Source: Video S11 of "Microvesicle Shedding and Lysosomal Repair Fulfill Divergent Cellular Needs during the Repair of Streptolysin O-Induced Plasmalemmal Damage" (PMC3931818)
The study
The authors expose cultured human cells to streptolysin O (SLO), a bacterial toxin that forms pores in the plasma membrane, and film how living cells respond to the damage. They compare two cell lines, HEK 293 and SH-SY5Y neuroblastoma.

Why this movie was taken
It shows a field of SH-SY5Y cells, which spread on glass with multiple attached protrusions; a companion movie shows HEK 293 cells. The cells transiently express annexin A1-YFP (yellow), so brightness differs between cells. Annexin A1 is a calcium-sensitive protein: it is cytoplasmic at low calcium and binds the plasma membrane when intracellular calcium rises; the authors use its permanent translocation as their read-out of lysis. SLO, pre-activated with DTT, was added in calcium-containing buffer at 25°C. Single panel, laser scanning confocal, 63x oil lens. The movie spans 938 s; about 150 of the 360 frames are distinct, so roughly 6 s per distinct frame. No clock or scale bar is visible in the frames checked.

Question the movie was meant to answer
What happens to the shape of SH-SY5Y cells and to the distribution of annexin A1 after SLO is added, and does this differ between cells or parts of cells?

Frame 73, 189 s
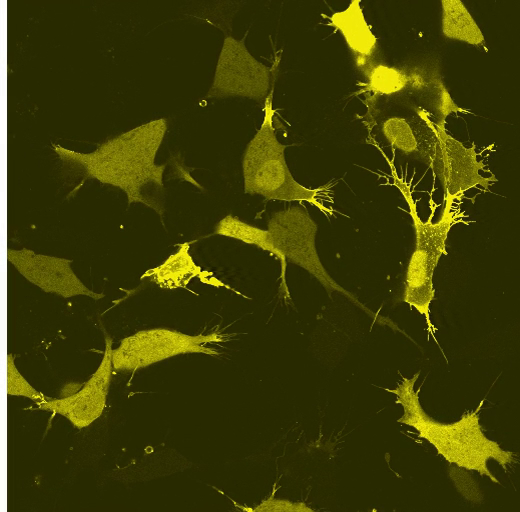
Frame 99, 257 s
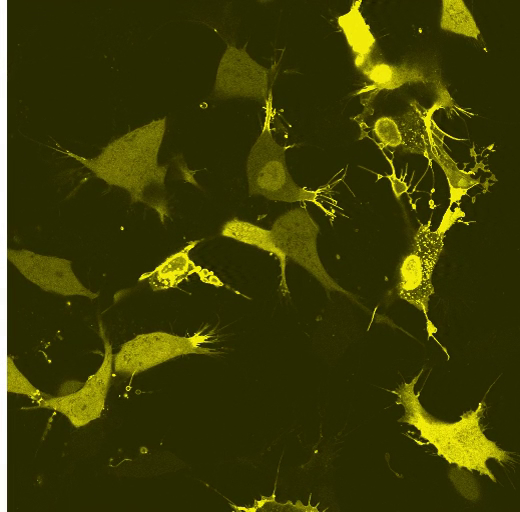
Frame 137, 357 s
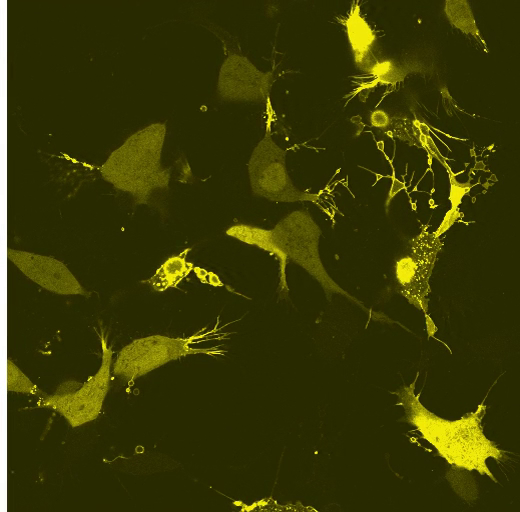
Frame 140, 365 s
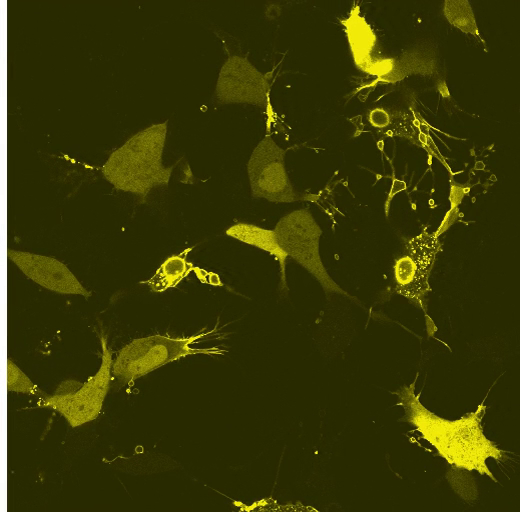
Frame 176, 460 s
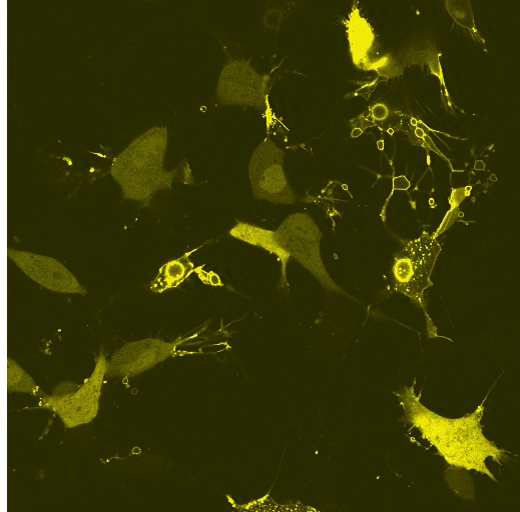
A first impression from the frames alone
Repeated, reversible annexin A1 translocation in the same cell, first in a process and later through the body. Frames: the triangular cell's process brightens from about 168 s, at 221-231 s and from 271 s, about 50 s apart, before beading. Its body later clears and refills (641-725 s). The elongated cell clears at about 365-440 s, refills by 460 s, clears again at 736-793 s and refills by 812-820 s. Known: annexin A1 binds membrane at raised calcium and releases when it falls. Inference: cells may go through several rounds of lesion and repair before an outcome is fixed, so a single translocation does not predict lysis. The roughly regular early spacing in the process could also reflect calcium release or pumping cycles instead of new pores.

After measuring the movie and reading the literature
Membrane-binding protein leaves and partly returns twice
In one of four toxin-treated nerve-like cells measured, a calcium-sensing protein drained from the cell body and partly came back twice, about six minutes apart, and a second cell showed two reversing local flashes in one arm before a later dip in its body.

What cannot be tested comes first: this movie has no calcium dye, no permeability dye and no toxin washout, so lesions and repair are inferred.

Annexin A1 sits in the cytoplasm at low calcium and on membrane at high calcium. A cytoplasm that darkens around a bright nucleus and then refills suggests a calcium episode that ended. Did any cell do this twice? One of four traced cells did; two of four had more than one reversing episode somewhere.

In the elongated cell, cytoplasm beside the damaged process fell from 1.19 to 0.31 of nuclear brightness (352-384 s) and rose to 0.90 by 452 s. It drifted from 0.98 to 0.57 by 712 s, fell abruptly from 0.61 to 0.21 (730-744 s), and reached 0.71 by 812 s. Returns are incomplete: raw brightness regained about 45% of its starting level by 460 s near the process and about 35% farther away.

Whole-frame jumps are frequent. Neighbours were nearly flat during both falls and the first return, so focus does not explain those. Most of the second return does coincide with refocusing; only a rise from 19 to 32 came before it. The process root also stayed bright as the cytoplasm refilled the second time, which a simple exchange would not predict.

The triangular cell's process brightened three times, peaking near 181, 226 and 284-289 s. Two pulses reversed; the third led to beading and rupture. That is not a rhythm. Its body cleared once, from about 591 s, starting at the pole that had carried the lost process, and partly refilled by about 775-790 s, later than the reader said. The central cell returned incompletely, and the upper cell's return is confounded.

None of four other toxin movies examined gave a clean two-cycle cell. S9 and S5 each show a single body reversal; S7 is suggestive; HEK 293 movie S10 was only viewed. The toxin-free movie S2 was not analysed.

Repeated damage and resealing from processes is my best guess (60%); store release or one wavering leak remain open. That one translocation does not predict lysis is already built into the paper: its criterion is permanent translocation and it shows single reversals. Repeated cycles in one cell were not found in the text read or in Figs 4, 6 and 8; Figs 1, 2, 3, 5 and 7 were not opened. A review already allows multiphasic calcium through progressive pore removal, and the likeliest earlier papers could not be opened. This is a small, real, new case of a known kind.

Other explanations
1. Focus or brightness change as the full account: about 5%. For: many jumps, several at the reader's times. Against: both falls and the first return of the elongated cell, the triangular body fall and the onset of the process pulses lie between jumps with neighbours flat. It does account for much of the second return.
2. Store release or pumping cycles rather than new lesions: about 20%. For: roughly similar spacing of process pulses, a travelling first pulse; SLO is reported to release ER calcium (PMC6215193). Against: only three unequal peaks, last irreversible; annexin A1 needs over 10-20 uM calcium (PMC6024578), hard to reach from stores (inference).
3. One continuing leak wavering around the annexin A1 threshold: about 15%. For: incomplete returns, downward drift between cycles, a dip at 434 s. Against: the second fall is abrupt (0.61 to 0.26 in one 6 s frame).
4. Shape change crowding cytoplasm into a contracting process: contributes to pulse height; does not explain a dark cytoplasm round a bright nucleus that then reverses.

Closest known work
Nearest opened: PMC3931818 (source): same reporter, single reversals, process-then-body order, permanent translocation as lysis. Left as new: one cell with two body cycles.
PMC6215193 (review, passages opened): multiphasic calcium from pore opening/closing or progressive removal of pores by repair; oscillations listed for other toxins (HlyA, listeriolysin O); ER release by SLO. Same idea, measured by calcium rather than annexin A1.
PMC6024578 (review, passages opened): annexin A1 binds only above 10-20 uM calcium; no repeats in passages read.
Not opened, not found in the searchable set: Babiychuk 2009 (calcium switch between repair and lysis) and 'Blebbing confers resistance against cell lysis', the likeliest places for an earlier report.
PMC3210454: abstract opening only; pneumolysin shape change, different question.

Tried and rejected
Regular 50 s rhythm: three peaks, 45 and 60 s apart, last irreversible; not accepted. Reader's 725 s refill of the triangular body: ratio was 0.43 there; corrected to about 775-790 s. Reader's 812-820 s refill of the elongated cell: mostly during refocus, though it began earlier. Focus as full cause: rejected using neighbours. Full recovery: rejected; raw brightness returned to about 45% (distal) and 35% (proximal) by 460 s. Fixed regions in S9 were invalid because the cell retracts; judged from images. S7 nuclei near saturation early; early ratios not used. Triangular-cell nuclear regions before about 450 s were unreliable and not used. Not done: tracing S10, analysing S2, opening Figs 1, 2, 3, 5, 7; no calls remained.

